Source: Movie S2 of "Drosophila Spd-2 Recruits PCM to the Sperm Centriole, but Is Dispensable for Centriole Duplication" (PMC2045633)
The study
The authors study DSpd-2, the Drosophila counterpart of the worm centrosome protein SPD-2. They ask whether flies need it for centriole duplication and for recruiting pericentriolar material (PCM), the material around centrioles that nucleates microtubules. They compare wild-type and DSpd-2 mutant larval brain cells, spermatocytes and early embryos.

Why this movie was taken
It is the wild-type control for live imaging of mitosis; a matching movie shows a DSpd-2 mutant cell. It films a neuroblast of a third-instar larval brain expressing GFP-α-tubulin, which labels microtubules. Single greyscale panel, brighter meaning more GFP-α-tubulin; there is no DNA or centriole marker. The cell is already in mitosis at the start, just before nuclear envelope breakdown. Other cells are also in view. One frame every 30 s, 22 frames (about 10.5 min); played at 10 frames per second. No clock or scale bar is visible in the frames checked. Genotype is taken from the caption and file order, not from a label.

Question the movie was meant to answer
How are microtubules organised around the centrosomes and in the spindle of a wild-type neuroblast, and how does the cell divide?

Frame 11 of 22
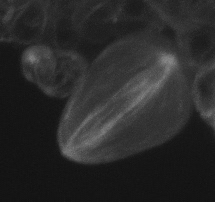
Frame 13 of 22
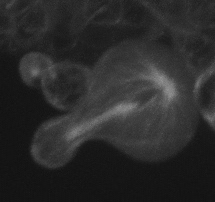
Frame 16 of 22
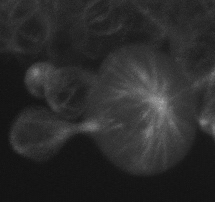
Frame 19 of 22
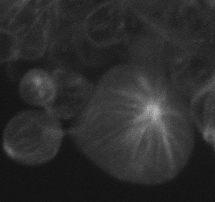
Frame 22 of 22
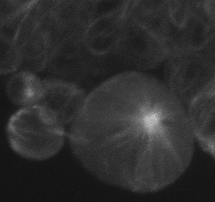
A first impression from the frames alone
Centrosome dominance reverses: the basal aster vanishes within about 30-60 s of furrowing while the neuroblast aster persists and strengthens. Seen: the two asters are comparably strong in frames 1-4, with the future small daughter's if anything brighter. At frame 11 the basal pole is still a focused tip at the cortex; by frames 12-13 no focus can be picked out in the small lobe, while the neuroblast pole becomes a large crescent and then a compact focus in frames 18-22. Established: in fly neuroblasts the retained centrosome keeps PCM and microtubule nucleation after exit. Inference: the abruptness at furrow onset suggests the basal centrosome loses activity or its cortical anchor during anaphase itself, rather than drifting down slowly in interphase. Focus is the main alternative.

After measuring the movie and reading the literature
Small daughter's microtubule focus dims, then returns
In one filmed fly brain stem cell, the microtubule focus at the small daughter's pole faded smoothly over about three minutes and then partly returned at the daughter's far edge, while the stem cell's own star of microtubules stayed strong.

The test this claim most needs cannot be run: the movie has no centriole or PCM marker and no z-stack. It shows one wild-type division, so every statement below is 1 of 1.

A fly neuroblast divides into a large neuroblast and a small ganglion mother cell, and the neuroblast keeps one active microtubule organiser. The first reader saw the small daughter's aster vanish within a minute of furrowing while the neuroblast's grew, and proposed sudden loss of basal centrosome activity or anchoring.

The imbalance is real. The poles are almost equal before frame 11 (basal/apical 0.99-1.26), then the ratio falls to 0.24 by frame 15. No compact focus is visible in the small lobe in frames 13-15. It is specific to that pole: signal above cytoplasm stays flat at the apical pole while falling 11-fold at the basal pole. That overturned my first reading of a decline common to both poles. Neighbours are steady and nothing saturates.

The dramatic parts fail. There is no step at furrowing: basal signal falls smoothly from frame 9, with nearly 60% gone by frame 11, partly as spindle fibres disassemble. Nor does the focus stay lost. A crescent reappears on the daughter's far cortex in frame 16, and by frame 21 exceeds the frame-11 signal, with microtubules fanning from it. The neuroblast peak only regains its starting level.

Focus is unresolved. The lobe dims and recovers and its edge blurs in frames 15-17, yet is sharp in frames 12-14. The Methods describe maximum projections, which would exclude focus loss, but the nucleus is almost black in both movies. I infer a single or partial plane.

The mutant repeats the direction weakly. Its peak ratio falls from 1.24 to 0.77, but by excess signal the ratio is erratic and both poles decline; a flattened daughter band remains, a bright neighbour interferes, and the movie ends too early to show a return.

The best-supported reading is gradual flattening or dispersal of the daughter's array through anaphase, with partial plane loss, beside a retained dominant organiser. The mechanism is untested. The nearest paper opened, PMC6162459, documents the retained apical organiser, but the PCM loss it describes is inside the interphase neuroblast. The source paper does not discuss the inequality; Figure 3E displays it, including the returned crescent. Figures 1 and 2 do not show this stage. The key early paper could not be opened. What might be new is the daughter's dip and recovery, in one cell and possibly a focus effect. Interest is low.

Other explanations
1. First reader's: abrupt loss of basal centrosome activity or anchor at furrow onset (about 10%). For: peak ratio 0.83 to 0.43 in 60 s with edges sharp; apical pole unaffected. Against: smooth decline beginning before the furrow; a cortical focus returns about 3 min later. No PCM or centriole marker.
2. Mostly focus: the pole leaves the plane and comes back (about 25%). For: lobe dims and recovers, edge blurs in f15-17, focus returns. The supplement describes whole-cell z-stacks shown as maximum projections, which would speak against this, but the nucleus is nearly black (WT about 25 against cytoplasm 37-55 above background; mutant about 10 against 45). That suggests a single or partial plane unless the nucleus spans the flattened cell (inference). Against: sharp edge with a weak focus in f12-14.
3. Bleaching, gain or saturation: rejected.
4. The late crescent is a non-centrosomal cortical array (about 5%, overlaps the above): not excluded; it rides on the daughter's own rim and microtubules fan from it in f20-22.

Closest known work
Nearest opened: PMC6162459 (review): one apical neuroblast centrosome stays an active organiser after division; the other, after centriole separation, rapidly loses PCM. Same: dominance of the retained apical organiser. Differs: that loss is of the second centrosome inside the interphase neuroblast, not of the pole inherited by the small daughter.
PMC10074082 (opened): active apical centrosome kept in all control neuroblasts (n=29), dependent on Spd2 level; mother centrosome goes to the small daughter. No time course of the daughter pole in the passages read.
PMC4554919 (opened): asymmetric astral nucleation in dividing neuroblasts, with slightly more ER at the apical pole (12.2% v 10.2%). Same direction, set early in mitosis.
PMC7433902 (opened): apical/basal centrosome molecular asymmetry; apical Cnb rises from anaphase. No basal microtubule decline in the passages read.
PMC5680339 (opened): spindle asymmetry at metaphase and telophase; length and position only.
PMC7147112, PMC5829501 (abstracts only): worm centrosomes weaken at anaphase onset and are pulled apart during exit; general analogue.
PMC2064101 (Rusan and Peifer 2007) could not be opened. Giansanti 2001 is cited in a check, not opened; from memory it treats aster inequality in late mitosis (a lead only).
Left as new: at most the dip and return of the daughter's focus, from one cell.

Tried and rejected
Decline shared by both poles in wild type (rejected; apical excess stays flat). Bleaching, gain drift and saturation (rejected). Full-depth projection as proof against focus loss (dark nucleus makes it unsafe). Neuroblast free-edge sharpness as a focus control (widths of 33-59 px, measurement failed, discarded). A step at furrow onset (smooth decline). Permanent loss of the basal focus (refuted by the return). Search elsewhere in the distal lobe in f13-15: no compact alternative focus; peaks of 38-52 lie on the side rim. Mutant as a clean repeat (excess ratio erratic, both poles fall).

